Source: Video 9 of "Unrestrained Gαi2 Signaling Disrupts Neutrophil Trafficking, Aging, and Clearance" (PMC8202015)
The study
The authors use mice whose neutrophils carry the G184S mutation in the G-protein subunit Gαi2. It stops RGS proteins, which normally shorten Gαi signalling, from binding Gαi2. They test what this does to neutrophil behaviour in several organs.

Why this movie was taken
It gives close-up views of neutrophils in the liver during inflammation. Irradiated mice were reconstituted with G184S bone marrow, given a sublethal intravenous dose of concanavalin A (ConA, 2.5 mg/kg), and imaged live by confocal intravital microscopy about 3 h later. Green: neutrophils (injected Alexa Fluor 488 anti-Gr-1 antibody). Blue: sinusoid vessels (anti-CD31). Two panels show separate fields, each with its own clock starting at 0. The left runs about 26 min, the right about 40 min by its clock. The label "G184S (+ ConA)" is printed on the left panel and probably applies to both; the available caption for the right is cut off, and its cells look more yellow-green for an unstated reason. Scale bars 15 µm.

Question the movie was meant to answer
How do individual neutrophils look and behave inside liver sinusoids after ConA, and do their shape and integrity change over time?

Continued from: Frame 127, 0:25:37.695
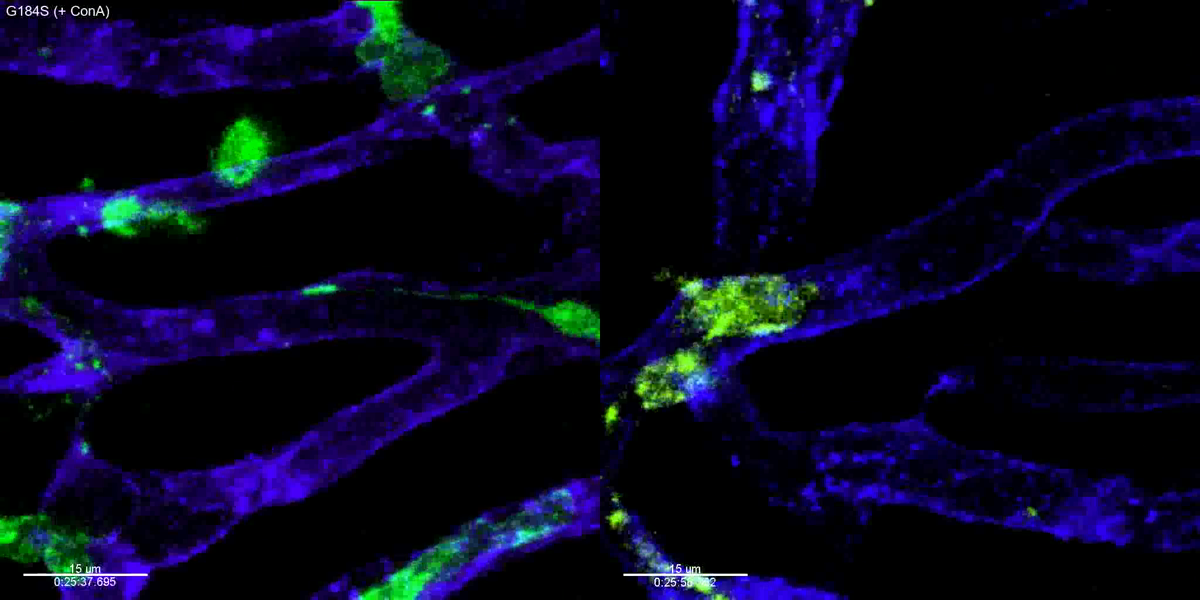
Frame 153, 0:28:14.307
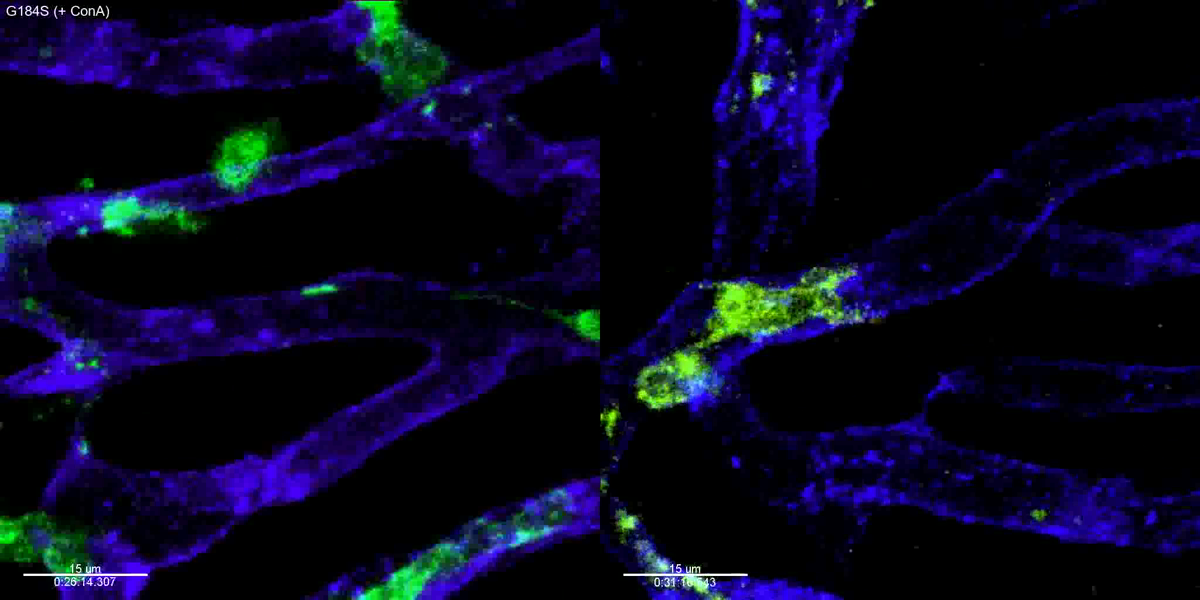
The left-field neutrophil appears to break its tail tether and leave a piece of itself on the vessel wall. Between 25:37 and the end of that recording at 26:14, the tether's free end retreats about 7 µm toward the body, while the body moves on only 3-4 µm. The remaining thread therefore shortens, the gap widens to about 13 µm with no Gr-1 detected across most of it, and a bright piece about 4 µm long stays fixed. Fading of an intact strand fits this less well than recoil of a broken one, so it is probably true fragmentation, with a stubborn adhesion holding the tip as the cell pulled away.

The upper neutrophil in the right field completes a full crawling step. By about 26:30 on its clock, it has spread back toward the junction while narrowing its front into a slim protrusion. The front then widens, and after about 28:40 the rear lobe is drawn up by roughly 7 µm, probably by actomyosin contraction. By 31:10 the front has forked along both walls, as if gripping each side, while a tapered process still points to the granular lobe. That lobe stays anchored, with a Gr-1 rim around a dim centre, and shows no progressive break-up.

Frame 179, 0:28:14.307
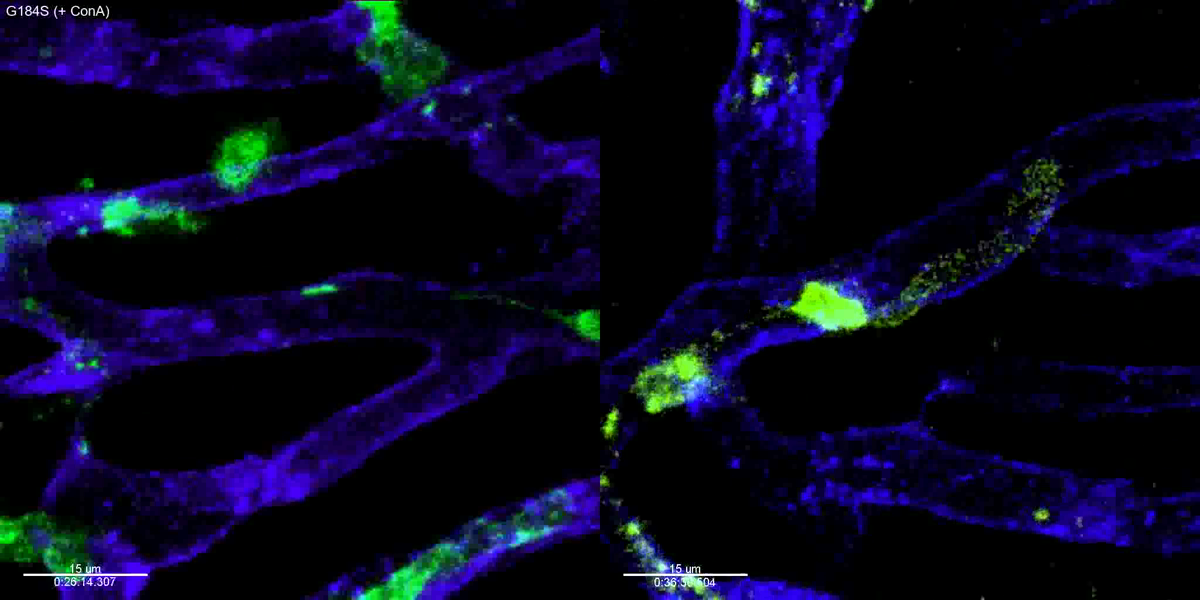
The upper right-field neutrophil now sends a long, sparsely labelled process ahead of a compacting body. By about 35 min on its clock, the arm on the upper wall is drawn into the body, while the lower arm grows along the wall and around the bend. Its tip gains nearly 30 µm by the end of the interval, about 5 µm/min on average. Meanwhile the rear comes forward about 10 µm, and the strongly labelled part shrinks from about 18 to 8 µm.

Two readings are open. The process may be a thin leading edge and the bright mass a contracted uropod: Ly6G, one of Gr-1's targets, is GPI-anchored, and antibody-bound protein may be swept rearward in crawling cells. The crawling-like speed and the unbroken link to the body fit this. Alternatively, the cell may be extruding material that carries labelled membrane. The authors' heading for this movie names NETosis as well as fragmentation, and this is probably the cell they mean. Gr-1 marks cell surface, not chromatin, and neither DNA nor membrane leakage is labelled, so these frames cannot tell a NET from a process.

A beaded Gr-1 trail still runs back toward the anchored granular lobe, probably retraction fibres or left-behind membrane.

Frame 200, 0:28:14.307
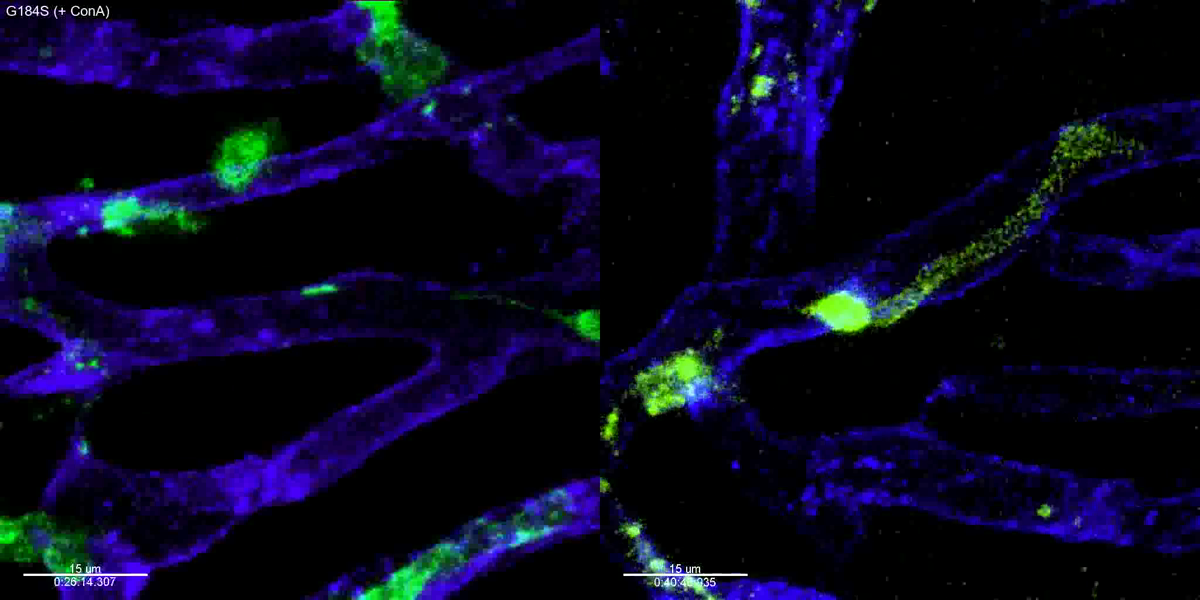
The right-field neutrophil keeps moving labelled material into its long process while its Gr-1-bright rear hardly advances, so the whole structure now spans about 45 µm. By about 37:20 on its clock, the front crosses the lumen to the opposite wall, widens there, then turns along the vessel. It gains roughly 10 µm by 39:20 and then stalls. The process behind it pulls off the curved wall and straightens across the lumen, which shows tension along it.

The rear rounds up from about 9 to 7 µm and loses about a quarter of its area, while Gr-1 signal in the process nearly doubles. A crawling cell could do this by contracting its uropod and driving cytoplasm and membrane forward. Release of cell contents, as in the NETosis that the authors' heading names, could also shrink the body and feed a strand. The spread, turning tip favours a living front, but without a DNA marker neither reading is secure.

The beaded trail behind the rear shortens to a stub and loses its link to the granular lobe, so much of it was probably a retraction fibre reeled in rather than shed membrane. The process stays continuous with the body, and the granular lobe stays anchored.

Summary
Neutrophils in inflamed liver work inside sinusoids barely wider than themselves, so travel depends on protrusion, wall grip and rear release. In the left field, one neutrophil crawled more than 50 µm in 26 min. It started at about 12 µm/min, then advanced in bursts of about 4-5 µm/min broken by pauses. It freed itself from the branch point by 4:28, sampled a side vessel around 20 min, then kept its original path. Its tail tip stuck from about 24:12, the tether thinned, and by 26:14 it had apparently snapped, leaving a piece about 4 µm long on the wall. In the right field, the upper junction neutrophil repeatedly extended and recoiled for about 26 min. It then drew up its rear, forked by 31:10, and sent one long, sparsely labelled process along the vessel. By 40:49 it spanned roughly 45 µm, with a compact, Gr-1-bright rear. The rounded cell stayed anchored throughout the 26-min left recording, and the granular lobe throughout the right one. Actin growth in front and actomyosin contraction behind probably drove the crawling, but neither was labelled.

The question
The movie shows G184S neutrophils that are highly variable: rounded and anchored, granular and stationary, or crawling with long tails and processes. Shape changes within a minute or so in motile cells. Integrity is not fully kept. The left cell very probably sheds a fragment: the tether's free end retreats about 7 µm while the body moves 3-4 µm, and the piece stays put. The main cell crawls on, so this is shedding rather than death. The authors head this movie fragmentation and NETosis, and the right cell is probably their NETosis case. Its shrinking body and growing process are compatible with that, but also with extreme stretching, because no DNA marker is present. There is no wild-type cell here. In the companion comparison after ConA, the G184S liver field held about three times as many small Gr-1-positive objects as the wild-type field throughout 40 min (roughly 130-140 against 40-50), with broadly similar numbers of large ones. That agrees with more fragments in G184S, although small objects may also be parts of cells out of plane, and it is one field each. Wild-type neutrophils in another companion movie also stretch along sinusoids and leave beaded Gr-1 material, so neither behaviour is unique to the mutant.

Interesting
First, the right cell's bright, compact rear and dim, growing process (about 34-41 min). This could be a uropod that collects antibody-bound Ly6G behind a thin front; uropod clustering of other membrane proteins is known in neutrophils (PMC2671458). Or it could be extruded material, including a NET. The pattern is clear; its nature is not. An extracellular DNA dye with a nuclear and a cytoplasmic reporter would decide.

Second, the crawling left neutrophil loses its tail tip. Integrins that fail to let go, or membrane deposition resembling migrasomes, could explain this. Neutrophil tethers elsewhere bear load, and rolling cells jump forward when one breaks (PMC4928115); here the free end recoils without an obvious jump of the body. I am fairly confident that it detaches, but not why it stuck. Fine volumetric imaging with integrin blockade, in mutant and wild-type cells together, would test whether prolonged Gαi2 signalling delays rear release.

Third, neighbouring cells behave differently in the same network, and the rounded one bulges past the CD31 outline for 26 min. It may be crossing the wall, trapped, or in an unlabelled vessel out of plane. I am sure that it stays, not where it sits. Three-dimensional imaging with a plasma tracer would locate it; mixed wild-type and mutant chimeras would show whether arrest depends on Gαi2.

